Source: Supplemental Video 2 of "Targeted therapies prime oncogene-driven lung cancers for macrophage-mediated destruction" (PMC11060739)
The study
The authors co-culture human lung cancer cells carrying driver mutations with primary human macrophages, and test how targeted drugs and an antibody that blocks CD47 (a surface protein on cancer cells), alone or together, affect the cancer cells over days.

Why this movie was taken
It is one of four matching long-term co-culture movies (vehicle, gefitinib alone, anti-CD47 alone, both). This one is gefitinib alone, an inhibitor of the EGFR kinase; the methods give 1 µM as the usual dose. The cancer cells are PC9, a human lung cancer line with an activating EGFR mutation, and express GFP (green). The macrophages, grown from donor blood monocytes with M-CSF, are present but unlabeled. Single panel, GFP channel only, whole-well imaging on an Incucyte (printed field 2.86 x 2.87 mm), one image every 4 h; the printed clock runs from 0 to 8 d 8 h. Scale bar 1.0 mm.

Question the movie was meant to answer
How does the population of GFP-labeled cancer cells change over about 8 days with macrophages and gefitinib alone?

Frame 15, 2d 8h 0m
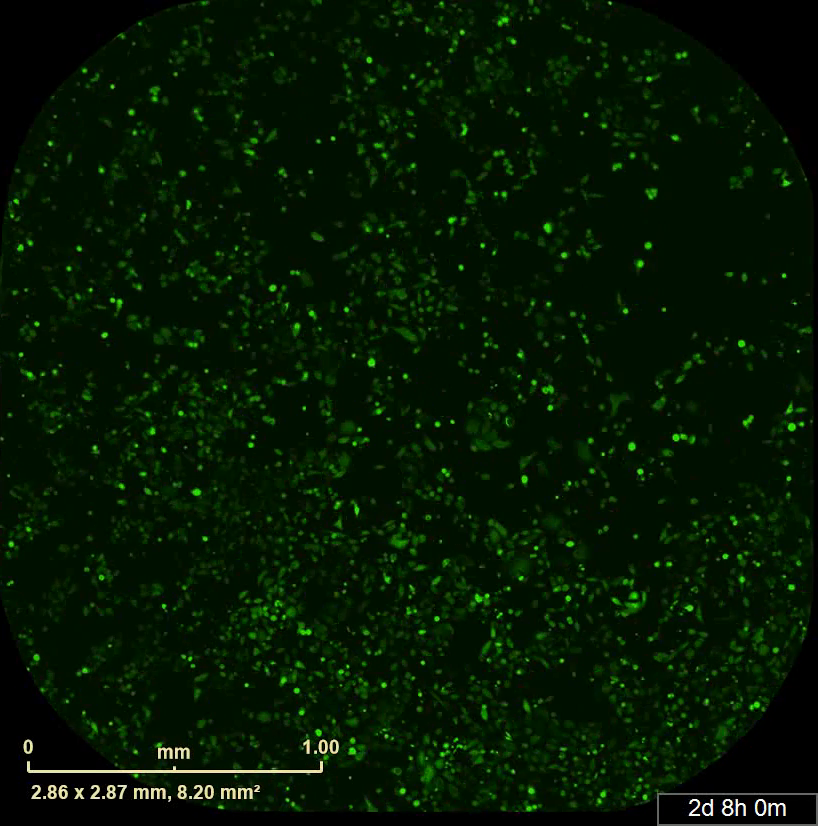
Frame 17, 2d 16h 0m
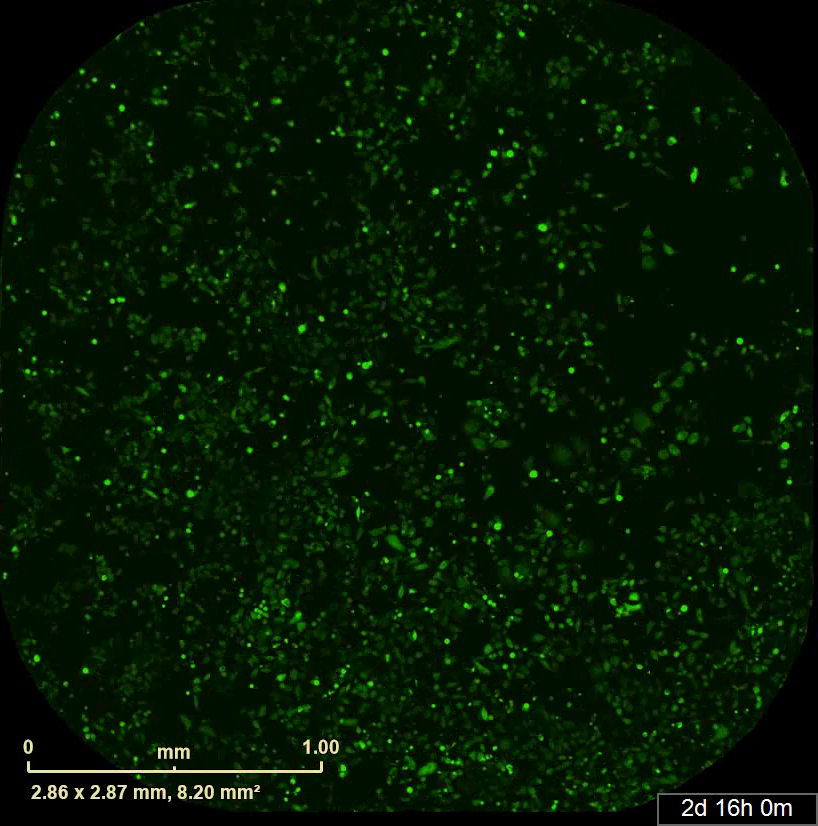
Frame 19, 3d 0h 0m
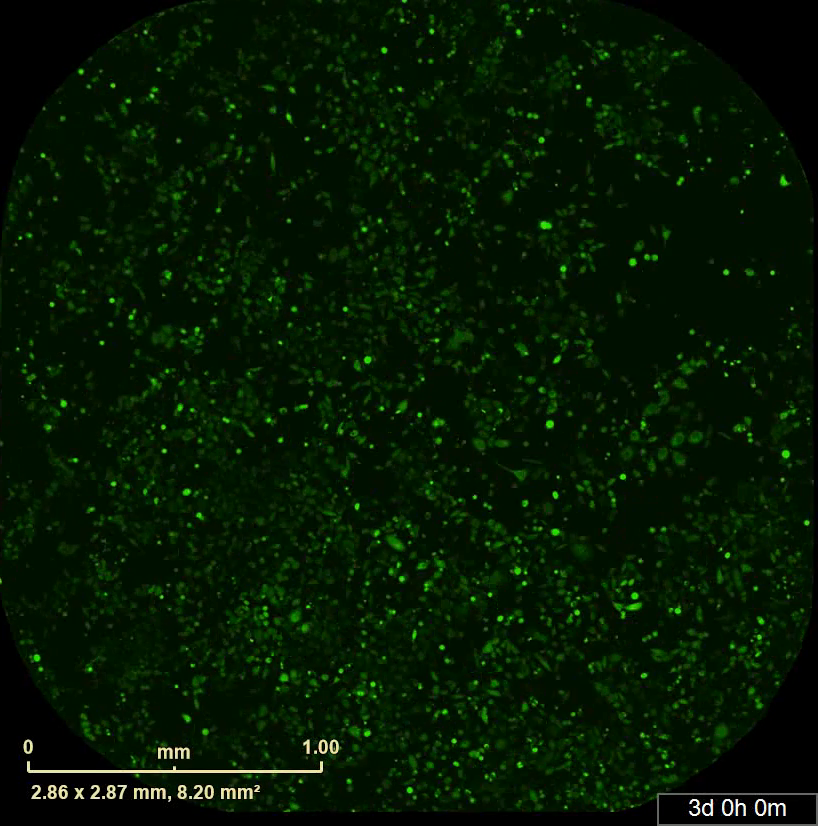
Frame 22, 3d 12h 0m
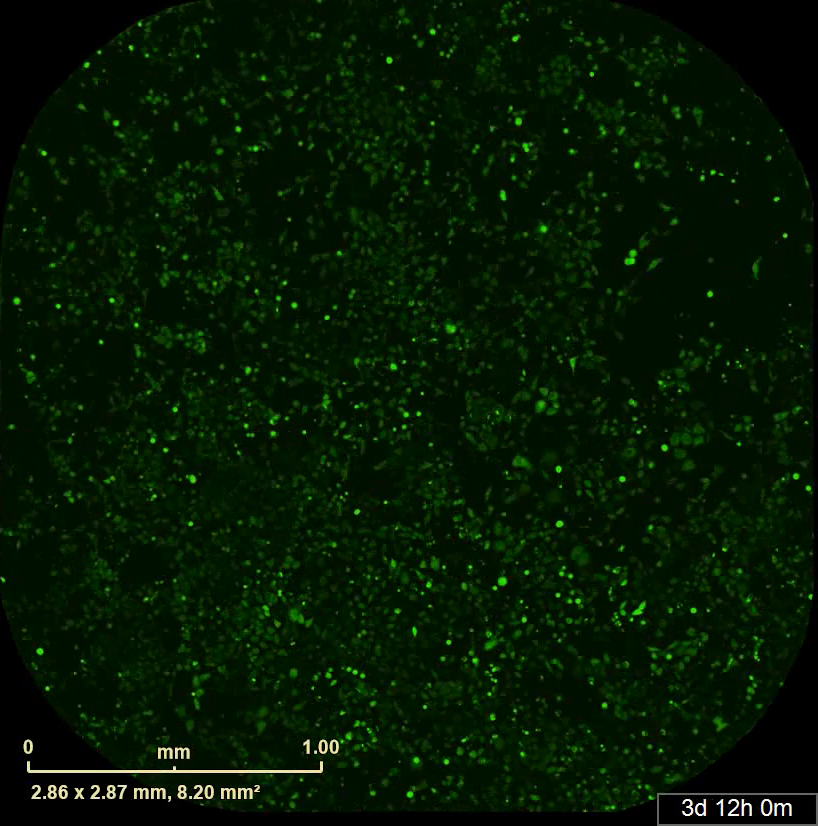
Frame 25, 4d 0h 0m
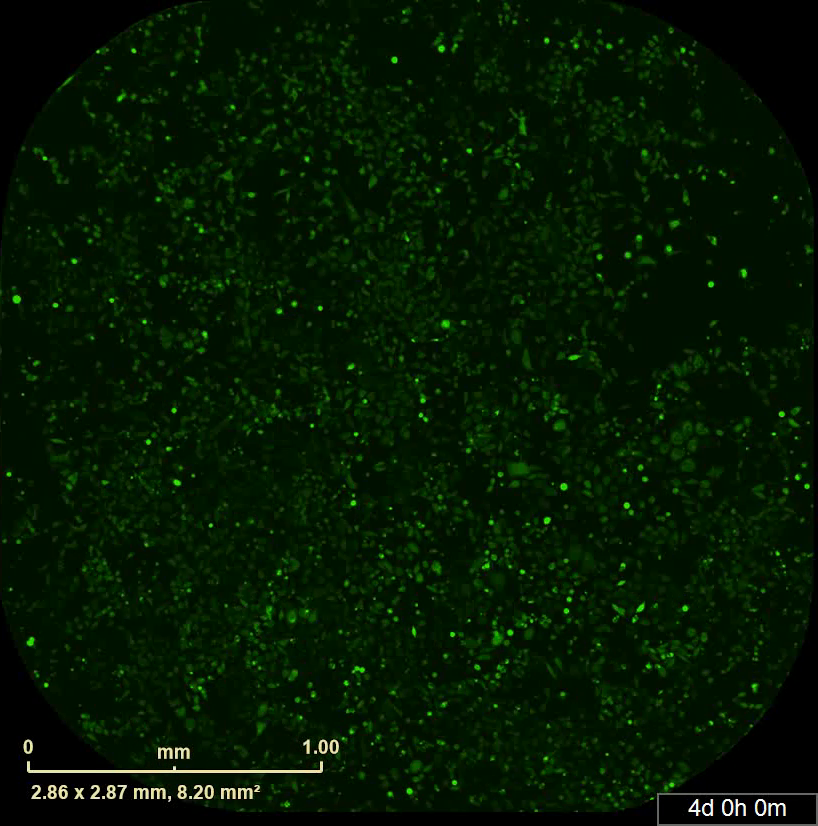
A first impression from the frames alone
A few isolated cells appear to found a lasting, bright, large-celled colony under gefitinib. Seen: two cells rounded at 56 h, then four flat bodies, then about six by 72 h. The patch kept filling to about 144 h while the crowded areas shrank, and its cells stayed larger, brighter and later more spindle-shaped than the small dim cells elsewhere. Inference: shared brightness and shape suggest a partly clonal family that cycles, or at least survives, under the drug. Known: drug-tolerant PC9 cells exist, and a minority can resume cycling. Immigration, more room to spread, and an initially GFP-high founder are live alternatives. A long-process shape also occurs in the vehicle well, so shape alone is not evidence of resistance.

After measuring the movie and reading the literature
One cancer cell founds a family under gefitinib
In one drug-treated well, one isolated, GFP-rich lung cancer cell became about eight cells by 84 h and helped seed a bright patch, but the later patch mixes in other cells, and whether this cell was resistant or just slow to stop dividing was not tested.

What is not tested comes first: with one gefitinib-only well, no cycle reporter and no drug retest, this movie cannot show resistance or lasting cycling.

What is seen is one family. The two rounded cells at 56 h come from a single cell that sat alone from the start. It rounds at 24 h without dividing, becomes two at 40 h, four by 60 h, seven at 80 h and about eight at 84 h. Most steps were 20 px or less, while the nearest clear outsiders were about 39-65 px away until 60 h and 25-37 px later. Immigration is therefore a poor account of the early family, though hand assignment is weakest at the last step. Drift and saturation were negligible.

The later patch is mixed or unresolvable. After about 84 h dim cells approach from the left, and a separate family stood to the right since 28 h. The patch went from 14 objects at 96 h to 33 at 200 h while the median region fell to 0.68, but other regions on the same bare floor also gained, and its count was flat from about 132 h.

Brightness holds until 168 h (median peak 43 against 27) and is lost at 184 h. The other described traits fare worse: objects in the patch are not larger at 72-144 h, only at 168 and 200 h, and aspect ratio does not separate them consistently. Single lineage cells were nevertheless large and GFP-rich at 40-68 h, and density does not predict brightness, so a GFP-rich founder is the simplest account.

Was the family drug-tolerant? Whole-well objects tripled by 96 h, and the paper's Supplemental Figure 17A shows parental PC9 growing about two days in gefitinib before levelling, which favours late arrest. Against that, the third round comes after the bend, and 0 of 6 other isolated cells that could be followed made a clear comparable family. I keep delayed, uneven arrest at about 60% and a heritable tolerant lineage at about 25%.

Such spread between PC9 colonies under an EGFR inhibitor is published (PMC8195356), as are cycling persisters (PMC13379369). The source figures I opened report GFP area and persisters, not founders. This is a well-traced single example of a known kind. Tracking every founder in the original images, with a cycle reporter and drug retest, would decide the rest.

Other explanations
1. Heritable drug-tolerant or pre-resistant lineage: about 25%. For: three fairly regular rounds, 0 of 6 followable comparison cells matching it, patch gain while the well shrinks. Against: chosen after the event; count flat from about 132 h; brightness fades by 184 h; late gain confounded by immigration; no functional test.
2. Immigration as the source of the first eight cells: under 5%, since outsiders were usually farther away than one step. As a contributor after about 84 h it is likely and its share unmeasured: dim cells approach from the left and another family sits at x 725-790 from 28 h.
3. Room to spread: weak for brightness, likely important for late filling, because other boxes on the same bare floor also gain (23 to 42, 25 to 36) while sparse boxes at the top right fall (25 to 21, 30 to 22).
4. Enlarged or polyploid founder after a failed division at 24 h: possible; one round-then-single event, DNA not measured.
5. GFP-filled macrophages among late bright vacuolated or long cells: possible, macrophages are unlabelled; does not explain the dividing family.
6. Uneven background or display: unlikely; background is 16 at the patch and four other sites, measured in the combination well, not in this well, and it does not test illumination gain fully.

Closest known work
Nearest opened: PMC8195356 (passages). Same: PC9, EGFR inhibitor, single-cell-derived colonies with widely different growth under drug, about 72 h equilibration in one line version, one nearly resistant subline, most subline variation reproduced by random division and death. Differs: erlotinib 3 µM, no macrophages, colonies grown before drug. Left as new: only one example family, in gefitinib beside macrophages, followed from a single cell.
PMC11060739 (opened): same experiment, persisters by area, no lineages.
PMC13379369 (passages): cycling persister PC9 lines under osimertinib; established lines, not early time-lapse.
PMC9209846 (Oren, cycling persisters): not available, a lead only.
PMC12469175: abstract opening only, genotoxic stress.

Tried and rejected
Disc counts around 10 isolated cells suggested typical growth to about eight; viewing 7 of them showed neighbours entering the discs, so the counts are not used. The other 3 were not viewed. Density against brightness: near zero. The 906 comparison boxes overlap and the patch was picked after the event, so no p value is claimed. Larger size and spindle shape did not hold up in most measured frames. Lineages were not tracked in vehicle; its whole-well count gives about 26 h per doubling over 48 h. Late bright cells could not be assigned to the founder.

